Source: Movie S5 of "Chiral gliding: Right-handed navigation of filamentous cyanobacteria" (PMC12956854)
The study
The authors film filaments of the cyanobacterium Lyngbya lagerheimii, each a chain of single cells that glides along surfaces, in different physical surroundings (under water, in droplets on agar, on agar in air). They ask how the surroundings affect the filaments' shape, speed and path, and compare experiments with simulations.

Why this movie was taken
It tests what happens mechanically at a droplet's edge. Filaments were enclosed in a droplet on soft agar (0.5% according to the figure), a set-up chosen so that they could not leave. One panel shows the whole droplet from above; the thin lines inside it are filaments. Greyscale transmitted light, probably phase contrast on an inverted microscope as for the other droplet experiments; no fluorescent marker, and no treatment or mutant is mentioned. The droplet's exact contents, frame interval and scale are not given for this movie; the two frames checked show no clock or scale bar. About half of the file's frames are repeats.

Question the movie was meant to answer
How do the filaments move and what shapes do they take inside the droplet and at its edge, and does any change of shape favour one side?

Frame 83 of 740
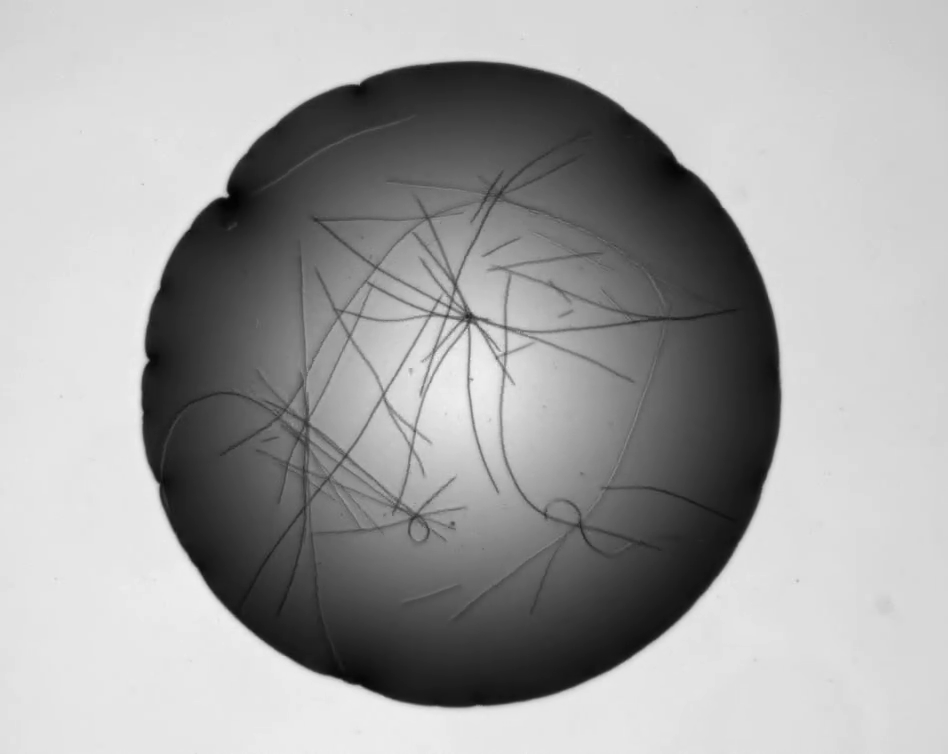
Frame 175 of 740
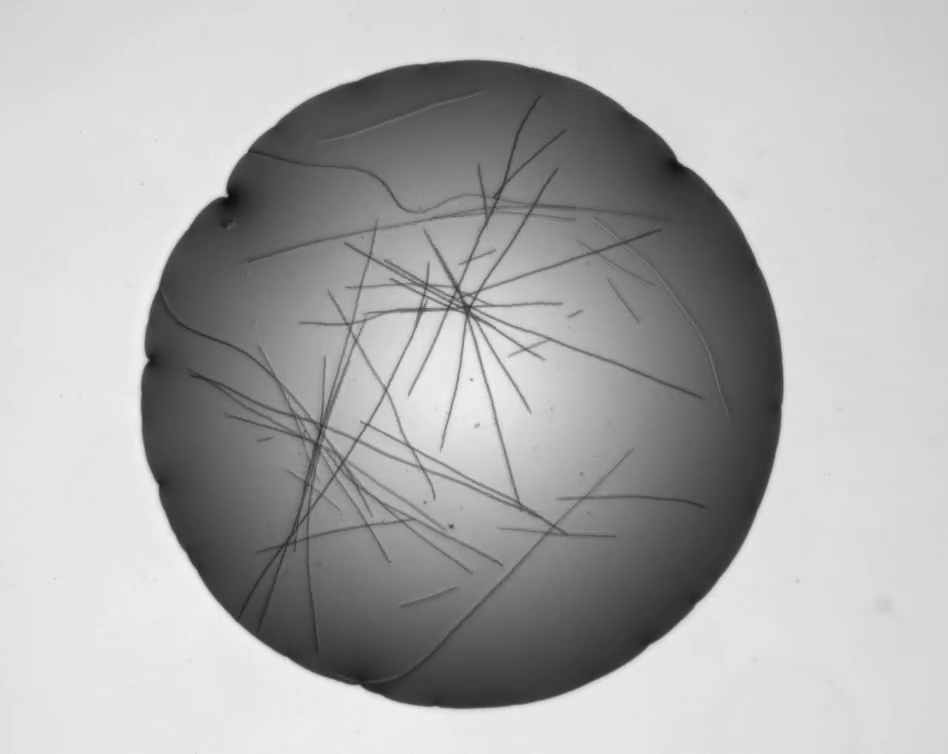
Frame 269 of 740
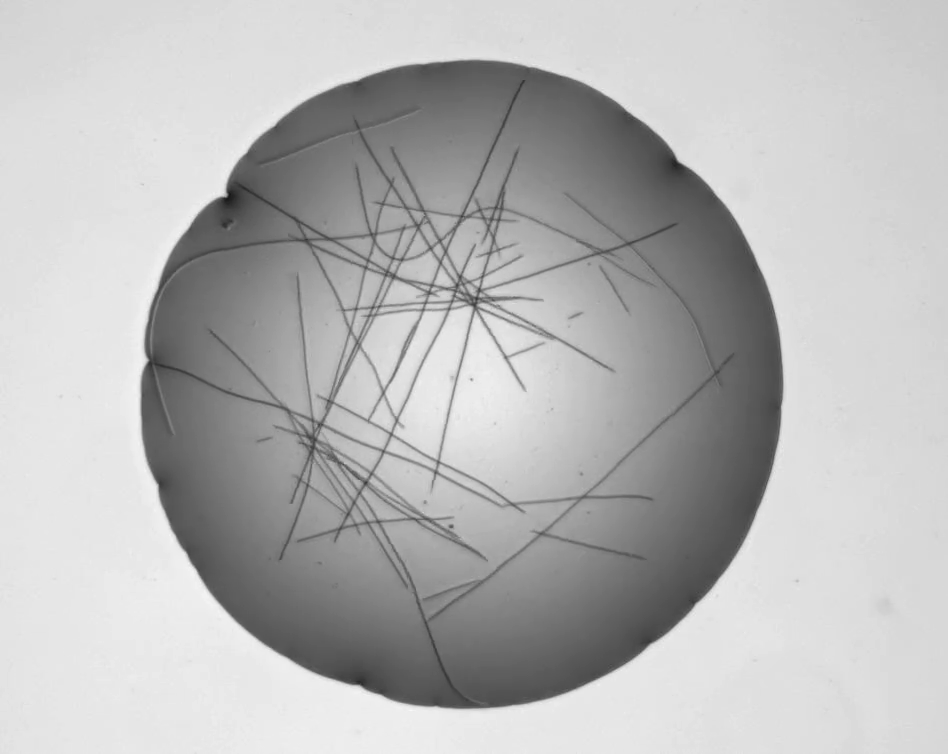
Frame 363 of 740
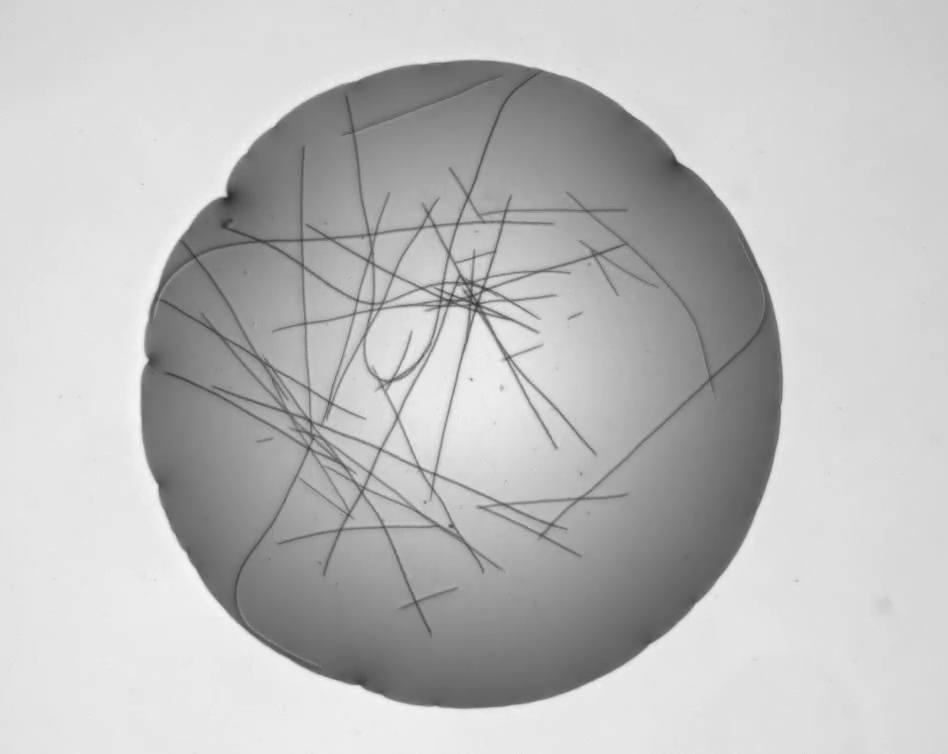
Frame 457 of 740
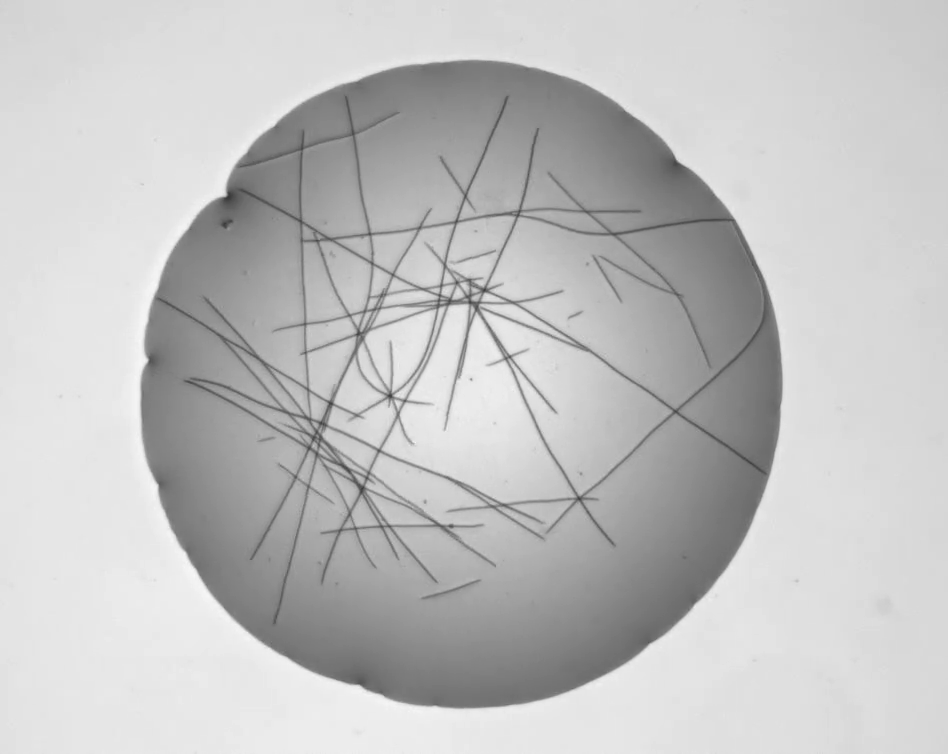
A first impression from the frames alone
A long-lived aster stays in one place while its filaments slide through it. In the frames, many nearly straight chains come to cross at almost one point by about frame 64. That point shifts only slightly relative to the droplet until the end, while its arms lengthen, shorten and change in number. Straight rods laid at random should give scattered pairwise crossings, so something probably draws crossings together and anchors them. It holds filaments sideways but lets them slide lengthwise, like a slip ring. Inference: candidates are a slime knot stuck to the agar, a wrapped filament acting as a cinch, or a debris particle. The background does not mention asters, and they could be an early stage of cyanobacterial clumping.

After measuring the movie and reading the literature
Gliding filaments gather into a sliding star
In one droplet, gliding cyanobacterial threads gathered into star-shaped crossings that stayed nearly still while threads slid through, and one of the three stars formed as a bent thread's loop appeared to pull tight and drag others in.

The decisive check, whether crossings at the star exceed chance, did not give a valid result. Two counts missed arms that the eye sees. A third gave an excess in two early frames only, but its randomised copies contained less filament than the real image, another spot tied with the hub, and it stopped at frame 85. Chance overlap is therefore judged only from how things move.

What is seen is a real star with a different history from the first reader's. At frame 64 it is not yet in place. A crossing of four or five filaments travels about 41 px, roughly 80 um, between frames 43 and 85. Meanwhile a hairpin in one filament, overlapping another's bend, narrows; its tip closes on the crossing from about 86 px to 15 px and merges by frame 75 (hand readings). Filaments bend sharply where they meet. This looks like a hook pulled tight by gliding, but which filament passes over which is not resolved, so the hook is inferred.

Afterwards the star stays nearly still but not pinned: its position varies by 4-6 px, more than specks inside the droplet (2-3 px) or outside (under 1 px), and the tracker may hop between crossings. It is compact from about frame 75 to 211, then spreads into a loose lattice, with central darkness falling from 0.44 to 0.19. The claim of one point lasting to frame 739 is too strong.

A second star appears near frame 450. One arm grows by about 100 px while the centre varies by 1-3 px, the clearest evidence for sliding. Some of its arms swing by tens of degrees and its pattern changes near frame 700. No retracting hairpin is seen there. In the lower left a travelling loop collects filaments, but is not shown to build the nearby crossing. Loop tightening is thus seen in 1 of 3 stars, in 1 droplet; adhesive slime explains the second at least as well.

Four other movies (three independent) show no such star, but none is a fair test: too few filaments, an open edge, or dense bundles. In the passages, Fig. 3 and supplement text read, the source paper uses this experiment only for buckling at the edge. The nearest known work reports dragged, twisted loops that sometimes entangle other filaments in Fluctiforma. What is left as new is an untwisted hairpin and a sliding, loosening star. Z-stacks, cutting the hairpin, slime staining and a repeat in other soft-agar droplets are needed.

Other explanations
Slime or pili adhesion at crossings without hooking: about 18% as sole cause for the main star, plausible as a helper (about 50%), and at least as good as hooking for star 2, which was captured abruptly. It does not by itself explain the narrowing hairpin.
Chance overlap in projection: about 8%; not formally excluded because the randomisation tests failed or were biased. Joint movement of crossings and bends at the hub argue against it.
Debris or agar-bound anchor: about 4% for the main star's start; no particle is visible at the final site early and the crossing travelled about 80 um. Not tested for star 2.
Gathering at bright light: about 2%; the star is off the brightest centre and others lie elsewhere; light was not varied.
Fluid flow or droplet spreading: about 3% as sole cause; could help before about frame 85, not at frame 450.

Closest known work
NEAREST, PMC12286601 (opened by passages): Fluctiforma draycotensis; long filaments buckle into loops that twist into plectonemes, which get dragged and sometimes entangle other filaments, suggested as a start of aggregation. Same: a filament's loop gathers others. What is left as new: an untwisted hairpin (1 case), in Lyngbya, and a multi-armed crossing through which filaments slide and which later loosens. Its Figure 5 video 3 was not viewed, so part of this may already be visible there.
PMC11578882 (opened by passages): crossing filaments glide over or under each other, 16 of 400 tracked crossings aligned; aster-like structures in simulations at strong aligning interaction. Differs: alignment in simulation, not hooking.
PMC4284469 (opened by passages): Phormidium meshworks, spirals and U-shaped bundles; no sliding star in passages read.
PMC4561352 (opened by passages): Oscillatoria-like filaments gather into colonies within minutes; no hub mechanism in passages read.
PMC10523214 (not opened, abstract only): entangled worm blobs, a general analogue.

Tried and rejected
Segment-based crossing counts: missed visible arms, so unusable either way. Raster arm count: only frames 21-85, uncorrected, its randomised copies hold 21-34% less filament length, and other spots tie with the hub; not counted as support. A check returned nothing. First speck tracking used a poor template; replaced in a check. 'Stays in place from frame 64': rejected, still moving. 'Single point to frame 739': rejected, loosens. 'Fixed like a speck': rejected, hub SD exceeds that of specks inside the droplet. 'All stars form by hooking': rejected, 1 of 3. My earlier remark that the frame-700 change in star 2 was a plotting seam: withdrawn; the arm pattern does change. Absence in S2, S3, S4 and S9 is not used as a negative control.

